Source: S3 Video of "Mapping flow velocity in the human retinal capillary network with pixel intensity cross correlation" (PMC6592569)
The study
The authors image the smallest retinal vessels of young, healthy volunteers with an adaptive optics flood-illuminated ophthalmoscope, and compare automated ways of measuring blood cell velocity with manual tracking of cells.

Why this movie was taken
It is a longer sequence from one subject, used to follow flow in several capillary segments over time. No dye or label is used; contrast comes from the blood and tissue themselves (593 or 750 nm light; which one is not stated for this movie). Top panel: raw registered frames. Bottom panel: the same frames after subtracting each pixel's rolling mean and temporal filtering, so that changing intensity stands out. Acquired at 300 frames per second; the tracked sequences are described as 1000 frames (3.3 s). The file has 1020 frames. Black areas are outside the imaged field, whose position differs between frames. Labels s17 and s31 probably mark vessel segments, but the paper does not explain them. No scale bar or clock.

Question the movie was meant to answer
How do blood cells move through individual retinal capillaries, and does their movement differ over time or between vessels?

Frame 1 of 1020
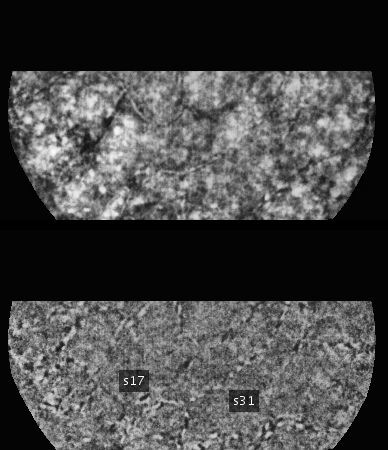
The retinal capillaries here feed the inner retina of a living human eye. Each is a tube of endothelial cells wrapped by pericytes, roughly as wide as a red cell, so from other work red cells are known to fold slightly and pass in single file, separated by plasma and occasionally delayed by a larger white cell. Arteriolar pressure drives them, usually at around a millimetre or two per second and faster with each heartbeat. Branching, local resistance and uneven sharing of cells at junctions should make neighbouring segments differ, and the experiment follows cells through individual segments to test this.

At this moment the capillaries appear perfused. In the raw view, only a few thin vessel-like lines emerge from the mottled retinal background, because a single cell absorbs or refracts little light. Once the static tissue is subtracted, short bright and dark beads line up in narrow curving rows, notably just below s17 and in the lower field near s31. These are probably red cells, or short trains of them, alternating with plasma gaps. Bead spacing is uneven, suggesting irregular cell spacing, while segments without beads could be briefly cell-poor, out of focus or lost in noise. One frame cannot give direction or speed.

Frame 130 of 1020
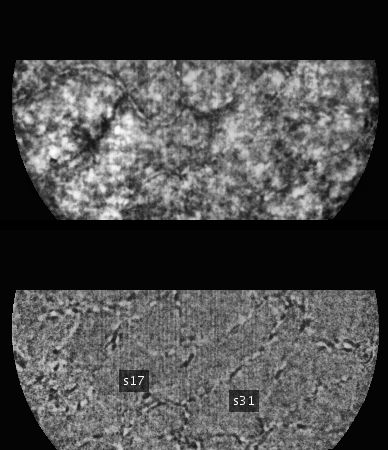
Red cells stream through a network whose layout does not change, and their direction now shows because single beads can be followed over consecutive frames. Cells run down the oblique capillary between s17 and s31, away from the busy outer junction at its upper end. Other cells enter the path below s17 at its mid-field end and run toward the label. The segments that looked faint at the start were perfused all along.

All measured segments slow together. The s31 capillary falls from about 3.4 to 2.4 mm/s and the s17 path from about 2.5 to 1.7 (velocities from the authors' map of this sequence), after an early maximum. This is probably the falling limb of a heartbeat, since one cause acts on every vessel at once.

Cell supply is also lumpy. A branch descending from the outer junction carries single dark cells and then almost none for about 25 frames, near 0.1 s at 300 frames per second, before cells return. A long dark train sweeps through the vessel above s17 within a few frames, probably packed red cells. Focus can reverse which parts look dark, so identity stays less certain than motion.

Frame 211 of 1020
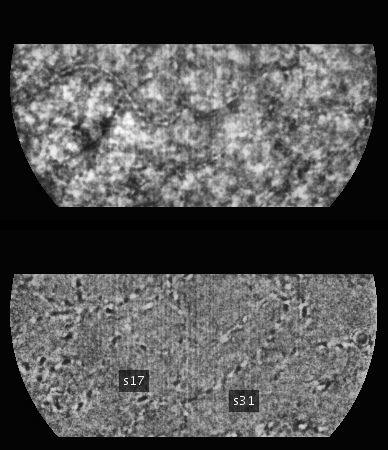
Flow keeps slowing toward the end of the beat in every segment. The s31 capillary falls from about 2.4 to 1.8 mm/s, the path below s17 from 1.7 to 1.4, and the branch descending from the outer junction to about 0.9. Neighbours differ about twofold throughout while sharing the decline, so local resistance probably sets each vessel's own speed and the pulse scales them all.

The slowing makes single cells easy to follow. Below s17, isolated dark cells run along the path one after another, with an empty interval of about 17 frames (0.06 s) around frame 190. The path's few isolated beads are therefore widely spaced moving cells, not a failing supply. The s31 capillary keeps a continuous bead chain.

The oblique limb above s17 moves at over 2 mm/s, so its whole content is replaced about every eight frames. Its change from a dark line to small dots samples different passing cells and need not mark one train giving way to sparse flow. The broad dark patch at its lower end persists, so it is probably static tissue or a deeper vessel. Eye movement has shifted the lowest vessels out of view, so their loss says nothing about flow.

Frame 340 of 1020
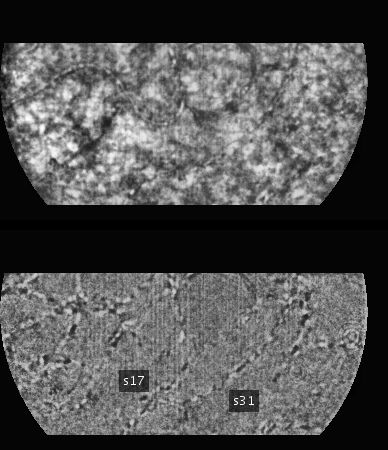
A heartbeat drives the network. Flow reaches its slowest near frame 220, then every segment accelerates within about ten frames of the others around frame 250 and is fastest near frame 270, before easing again. The s31 capillary rises from 1.8 mm/s to nearly 3.5 and is still near 2.9 now. The path below s17 goes from about 1.4 to 2.4 and the branch descending from the outer junction from 0.9 to 1.6. The abrupt rise and slow decay fit systolic pressure reaching the capillaries with little smoothing. Other work finds that this cardiac imprint is damped along the network [PMC10575526], but here the rises are too close together to rank vessels.

The chain below s17 looks connected again because more dark cells per second arrive as flow quickens. The s31 chain weakens while flow is fastest and sharpens as it slows, so its weak spell need not mean missing cells.

Above s17, pale and dark contents pass rapidly along the crossing limbs, probably plasma gaps and red-cell trains; single views cannot show whether the limbs exchange them. The ringed spot moves with the field edge, so it is probably optical, not a trapped cell.

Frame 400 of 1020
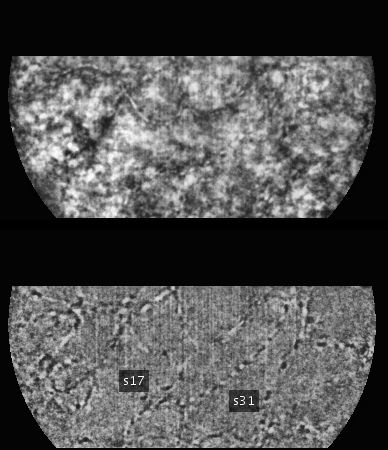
The network relaxes after the systolic surge. Speed falls everywhere, from about 2.9 to 2.4 mm/s in the s31 capillary, 2.1 to 1.6 in the path below s17, and 1.5 to 1.1 in the branch descending from the outer junction. Because fast and slow vessels decline in proportion, a falling driving pressure is a better explanation than events inside single capillaries.

Bead supply persists through the decline. The s31 chain never empties; its contrast rises as the cells slow, so patchy single views reflect fast motion and noise. Dark cells keep arriving along the path below s17, with one gap of about 14 frames near the end. Changes in bead contrast on these two paths do not track each other, so a shared dip in cell delivery is not supported, although their speeds do vary together.

Above s17, the oblique limb moves near 3 mm/s and exchanges its contents several times, so pale stretches, beads and one long dark body pass in turn. They are probably plasma-rich gaps and red-cell trains, with no lasting plug. The neighbouring descending limb likewise carries dark and pale contents through in turn.

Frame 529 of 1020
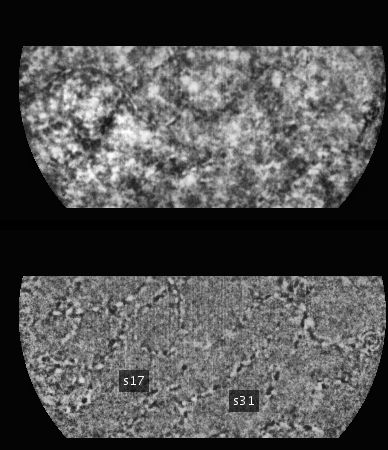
A second heartbeat arrives. Flow slows to its minimum near frame 500, with about 1.2 mm/s in the path below s17 and 0.8 in the slowest outer branches, then rises in every segment around frame 525. The s31 capillary has climbed from about 1.9 to 2.7 mm/s by now. The two upstrokes are about 275 frames apart, or 0.9 s at 300 frames per second, near 65 beats per minute, which is a normal resting rate and supports that time base.

The s31 and s17 paths stay perfused; their chains are clearest in the slow phase, when cells move least between frames. Their changes in appearance therefore do not require a shared fall in cell supply.

Above s17, pale and dark stretches pass along both limbs, each lasting only a few frames because flow there exceeds 2 mm/s. At the outer junction, a limb brings beads inward from the field edge, while the descending branch carries single cells away. A pale body larger than its neighbours now lies where they meet, above the bend. It could be a white cell or a plasma gap, but the beads around it keep advancing and accelerating, so it is not blocking flow.

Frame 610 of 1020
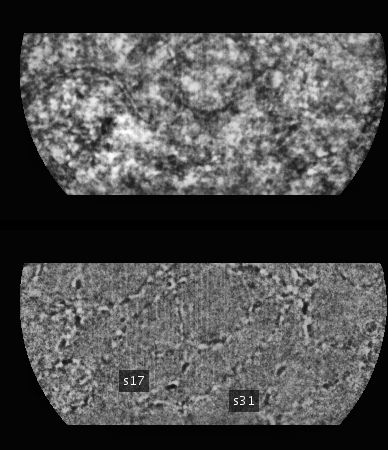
Flow peaks and then begins to ease through the outer vessels and the rest of the network. Around frame 547 the s31 capillary reaches about 3.1 mm/s, and it is near 2.7 now. The inward-running outer limb stays above 1 mm/s, so the large pale body passed at once; beads continue on both sides of its position without a queue. A white cell that squeezed through unhindered and a plasma gap both remain possible.

The s31 chain and several outer branches look faint while flow is fastest. Cells keep streaming along the descending branch and the path below s17 through this phase, so the weak contrast probably comes from fast motion, with little need for a loss of focus or cells.

A mid-field segment that had looked nearly blank now carries long, paired dark and pale contents. It leads into the path below s17 and is among the faster vessels, near 3 mm/s, so each object stays only a few frames. Its blank appearance reflected rapid passage and low contrast. Vessels keep their rank, with the descending branch at less than half the speed of this link, so resistance probably differs between neighbours.

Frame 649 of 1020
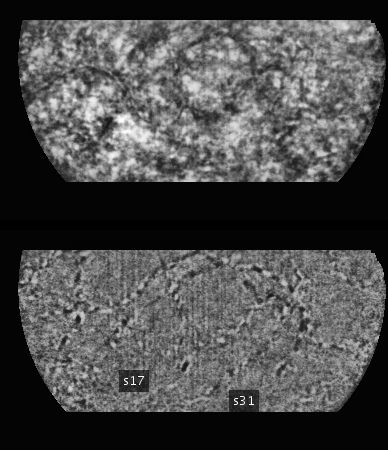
The network is in the slowing phase of its second full beat, and an eye movement now brings more of the arched capillary above mid-field into view. Beads run along it from the outer junction over the arch and on toward the vessels above s17, so the outer junction is its upstream end. Its speed falls from about 2.7 to 2.3 mm/s on the far side, while the outer part of the arch is slower, near 1.5. In the raw view, the arch and fainter vessels outline a round island of tissue, which the surrounding capillaries probably supply by diffusion.

The path below s17 has a real gap in cells: after a close series of dark cells, none passes for about 20 frames, or 0.07 s, around now. This is probably a plasma stretch, because flow in neighbouring vessels continues. The s31 chain does not share the gap; its beads continue at about 2.4 mm/s. Local delivery thus varies within a common pulse.

At the outer junction, long dark contents, probably a packed train, give way to compact beads, so the train did not lodge there.

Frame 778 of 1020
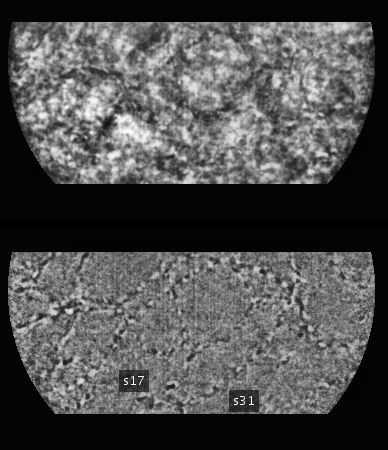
Flow falls to its third minimum, near frame 766, with about 1.8 mm/s in the s31 capillary, 1.2 in the path below s17 and 0.8 in the branch descending from the outer junction. The slow phase reveals how streams divide. At the lower corner of the central island, a long pale stretch enters around frame 715 and splits: part runs up the vessel on the island's s17 side, and part runs around a curved loop below the junction above s17. A single cell cannot do that, so it is probably cell-poor plasma.

The loop bounds a smaller neighbouring island. Its pale stretch reaches the junction by about frame 750 and then appears in the vessel arching away beyond it. The junction above s17 may therefore be partly a crossing of two capillaries at different depths, with limited sharing.

Farther upper left, two long dark trains pass down the vessel that meets this junction, near frame 700 and again now. The outer descending limb also clears its dark contents, so neither train lodged. The s31 chain and the path below s17 remain perfused, and the latter carries a close row of dark cells in mid-interval.

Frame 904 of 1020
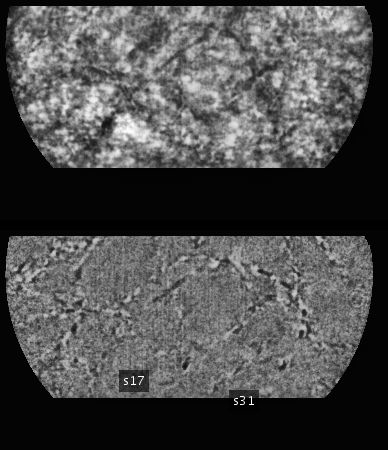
A third upstroke reaches all vessels around frame 796, and flow stays fast. Two neighbouring capillaries on the s17 side of the central tissue island now show different loads and speeds. The upper one, a continuation of the arch, keeps mostly separate beads at about 2.5 mm/s. The link just inside it moves faster, near 4 mm/s, and carries long contents: a pale stretch near frame 820, and now a long dark streak, also visible in the raw view, probably a packed train of red cells. Each clears in a few frames, so the link looks intermittent because its contents are long and fast.

The pale stretch shows the route. It runs down the inner link, through the junction above s17 and on into the oblique limb within about 14 frames, at roughly 3 mm/s, staying in one stream. This supports a crossing, or at least little exchange, at that junction.

The island's lower border passes dark and pale stretches in turn. The field edge now cuts off the lower part of the path below s17, but cells still run through its upper part. The s31 chain is weaker during this fast phase, as in earlier beats.

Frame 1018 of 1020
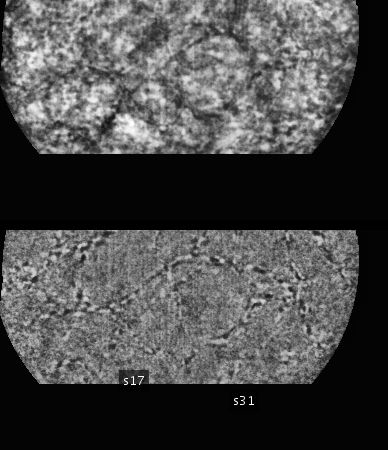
The network slows through the last beat as the movie ends, with the s31 capillary near 1.8 mm/s, the path below s17 near 1.4 and the branch descending from the outer junction near 0.9 shortly before the end. The whole recording thus covers nearly four cycles of the same pulse.

The clearest event is a gap in cells. The descending branch carries none from about frame 920 to 960, roughly 0.14 s and the longest gap there, while the adjoining limb from the field edge still carries beads. Red cells probably took the other route at this fork, leaving mainly plasma, because cells are not shared in proportion to flow. The visible part of the path below s17 is also empty for about 15 frames, and both refill.

On the s17 side of the island, the inner link has lost its dark streak, and the upper channel carries an elongated row with a pale stretch where it joins the arch. The thin pale thread beneath the arch follows the island's outer border and its cross-link to the outer junction, both perfused earlier, so it is not a newly recruited capillary. No lasting plug is seen.

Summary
Retinal capillaries carry red cells nearly in single file, driven by arteriolar pressure; this is known from other work. In this movie, about 3.4 s long at 300 frames per second, beads moved through fixed tubes and every measured segment pulsed together. Flow was slowest near frames 220, 500 and 766 and rose sharply near 250, 525 and 796, about 0.9 s apart, as expected for a resting heartbeat. Cells ran from the field edge into the outer junction, over the arch above the central island and on toward the vessels above s17; others ran down the s31 capillary, the path below s17 and the outer descending branch. Supply was lumpy within this pulse. A pale stretch divided at the island's lower corner (715–735), another ran from the inner link into the oblique limb (817–831), dark trains passed the upper-left vessel (700, 778), and the descending branch had no cells from 920 to 960. No lasting plug was seen.

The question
Answered for most segments. Cells move steadily in one direction in each clearly tracked capillary, but speed varies with time and vessel. By the authors' own velocity map, which the bead tracks here agree with, the s31 capillary ranged over about 1.8–3.4 mm/s, the path below s17 about 1.2–2.3, the descending branch about 0.8–1.6, and the fast inner link about 2.7–4.2. Speeds rose and fell almost in parallel, so the heartbeat explains most change over time, while local resistance or position in the network probably explains the lasting differences. Cell spacing varied separately: bead contrast on the s17 and s31 paths did not change together. The movie does not show me the direction of flow in the island's outer border and cross-link, or which vessels are arteriolar or venular. Focus and fast motion also weaken some beads.

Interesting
1. The junction above s17 may be partly a crossing. Pale contents from the inner link continued into the oblique limb (817–831), while those from the curved loop appeared in the upper-left vessel (745–757). Moderate confidence. Test with OCT angiography for vessel depth, and by following many gaps through the junction.

2. At the outer fork, the descending branch was empty for about 0.14 s (920–960) while the adjoining limb stayed beaded. Unequal red-cell sharing would explain it. Moderate confidence, because the parent's contents were not counted. Test by counting cells in all limbs over many heartbeats against each limb's flow.

3. Fast and slow neighbours differed severalfold in speed yet had broadly similar relative pulses, with rises within about 15 frames of each other. Other work links flow to branching and distance from the arteriole [PMC10575526], so position and width may set the mean while the pulse is passed on. Low confidence. Test by tracing each segment to its arteriole and measuring diameter and pulse delay.

